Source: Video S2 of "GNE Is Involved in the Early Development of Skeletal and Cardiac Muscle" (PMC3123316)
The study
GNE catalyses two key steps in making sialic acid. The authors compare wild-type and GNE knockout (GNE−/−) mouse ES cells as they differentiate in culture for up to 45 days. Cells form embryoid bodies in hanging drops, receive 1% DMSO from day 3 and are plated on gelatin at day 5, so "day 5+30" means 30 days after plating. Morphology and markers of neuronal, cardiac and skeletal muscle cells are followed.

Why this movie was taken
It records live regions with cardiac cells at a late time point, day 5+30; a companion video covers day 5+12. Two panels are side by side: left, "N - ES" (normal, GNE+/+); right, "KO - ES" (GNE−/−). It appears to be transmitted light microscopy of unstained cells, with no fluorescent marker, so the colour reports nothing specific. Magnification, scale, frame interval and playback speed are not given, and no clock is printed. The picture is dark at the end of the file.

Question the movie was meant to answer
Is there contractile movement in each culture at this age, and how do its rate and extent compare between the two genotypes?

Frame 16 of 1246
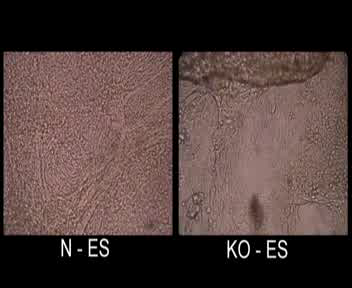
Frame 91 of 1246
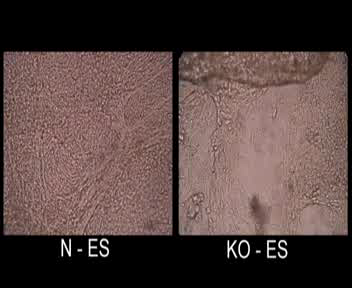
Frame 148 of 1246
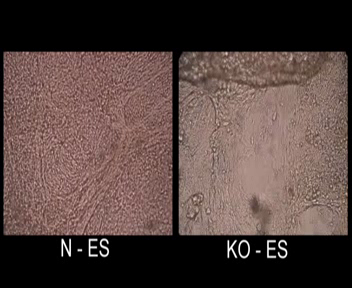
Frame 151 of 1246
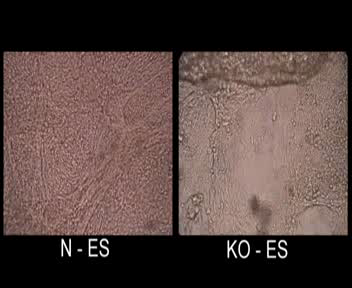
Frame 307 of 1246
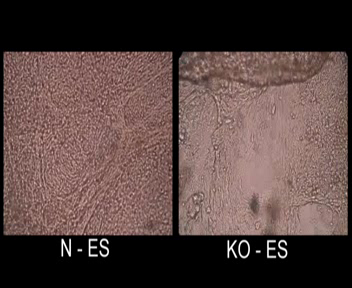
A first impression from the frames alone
Slow knockout cycle with a quick inward pull, a hold and a long lengthening, unlike a twitch. Seen: four inward pulls begin near frames 172, 430, 682 and 898. Each takes about 40 to 55 frames, is held, then gives way to a much slower lengthening. Wild-type tissue twitches about every 42 frames and relaxes within about 15. Known: a sustained phasic pull of this kind is typical of smooth-muscle-like tissue, whereas cardiac twitches are brief. Inference: this late knockout field may be moved by smooth-muscle-like or myofibroblast-like cells rather than cardiomyocytes. Cardiac tissue pulling a heavy load, an outside pull with recoil, or a slowed clip remain possible.

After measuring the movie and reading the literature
Late knockout tissue pulls slowly and holds
In the one available late-stage film of stem-cell cultures lacking the enzyme GNE, four of four movements are slow pulls that are held and slowly let out instead of brief heart-like twitches; which kind of cell makes them was never tested.

What cannot be settled comes first: no marker, calcium signal or drug was applied to this field, playback speed is not stated, and there is one late knockout film. Cell identity is therefore inference.

The film was made to show that GNE-null heart cells, which beat normally at day 5+12, beat much more slowly at day 5+30. The first reader noticed that the knockout movement differs in shape as well as rate. That holds up. Four of four cycles show an inward pull taking about 40 frames. In all three complete cycles it is held for 60-72 frames and then lengthens almost linearly until the next pull, with no rest. Half-width is about 150 frames, some 60% of the cycle. Lengthening is only two to three times slower than pulling, less extreme than claimed. Thirty-one of 60 tracked patches show all four pulls; the second and fourth miss much of the right side.

Wild-type twitches in the same film (7 of 7) have a half-width of 9-10 frames in a 42-frame period. At day 5+12, 16 of 16 knockout events and 16 of 16 wild-type events are brief. Rise, duration and period differ from wild type by about 9, 16 and 6 times, so one slowing factor does not give this shape. Wild-type-like twitches of 0.1 px would have been detected in the knockout and were not.

The tissue itself shortens: strand to spindle cell by 7-9% and strand to quiet right-hand cells by 3-4% in four of four pulls, while the dense mass keeps its length. My earlier strain map gave 20-30% by area; that was too high and is withdrawn. A differently timed right zone may be a second source, but its trace is noisy. Similar exposure ramps in both knockout clips argue against strong slowing, although two later exposure steps are unexplained.

At 25 frames per second, itself inferred, each pull lasts about 6 s and recurs every 9-10 s. That fits phasic smooth muscle and is near gut muscle organoids (13-20 s), but slower than one mouse gut culture (2-5 s). Knockout cardiac beta-MHC is very faint or missing at 5+30, yet visible at 5+27. I put smooth-muscle-like tissue at about 45% and failing or loaded cardiac tissue at about 37%.

The paper reports the slower rate, not the shape. Slow contraction in cultured gut muscle is known, so this is a new case of a known kind, in one field. It is a caution that this late 'cardiac' focus may not be cardiac; troponin and smooth-muscle myosin staining of filmed foci would decide.

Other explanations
1) Failing, immature or heavily loaded cardiac tissue: about 37%. For: rate in KO foci falls step by step (65, 35, about 8 per min), beta-MHC visible at 5+27, the lengthening region is compliant. Against: half-width about 16 times the WT beside it and about 40 times KO at 5+12. 
2) Short skeletal myotubes or a slow non-muscle actomyosin network: about 10%. For: single or short MyHC-positive cells in KO at 5+20 and 5+35. Against: Pax7/MyoD nearly absent; non-muscle pulsing usually takes minutes (established knowledge). 
3) KO clip slowed: about 5%. Against: start-up exposure ramps in the KO clips are similar, ending about frame 31-34 in S2 and 34-41 in S1; WT and KO shapes do not scale by one factor. For: S2 KO has later exposure steps at frames 49 and 151 that I cannot assign, the exposure clock may vary with scene, and duplicated source frames could not be tested. 
4) Outside pull with recoil, flow, focus or stage: about 3%. Against: local shortening with near-still right-hand cells, a right zone out of step (r=-0.26). A source beyond the frame cannot be fully excluded, and the right-zone trace is noisy and disagrees between patches (peaks 619 or 541 in a check). Reversal is made very unlikely by the exposure ramp at the start.

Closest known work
Nearest opened: PMC3123316 (source): reports the slower rate of the same foci; left as new is the altered shape (held pull, no rest, 4 of 4 in one film). PMC12373395 (opened, passages): chicken hindgut smooth-muscle/interstitial-cell organoids contract every 13-20 s; similar interval, but marker-defined gut cells, not ES cells. PMC5931477 (opened, passages): mouse intestinal muscularis cultures, mostly 2-5 s periods; cites Kuwahara 2004 on gut-like structures from mouse ES cells, which I could not find in PMC and did not read. PMC3821630 (opened, passages): GNE-null ES cells have lower Nkx2.5; no contraction. PMC3429416 (search abstract only): smooth-muscle cells from human ES embryoid bodies; no GNE.

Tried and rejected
One time-stretch of a WT-like beat (ratios 8.9, 15.9, 5.9). Hidden WT-like twitches, with an injected-signal control. Whole-panel stage or focus drift. Reversed or strongly slowed clip (slowed clip not fully excluded). Frame differences were not used for timing because the codec pulses every 15 frames. My own claim of 20-30% areal shortening is withdrawn after the landmark test gave 7-9% linear shortening; the fourth pull's lower-right strain peak lies on drifting debris. Trackers in checks failed technically and were redone.

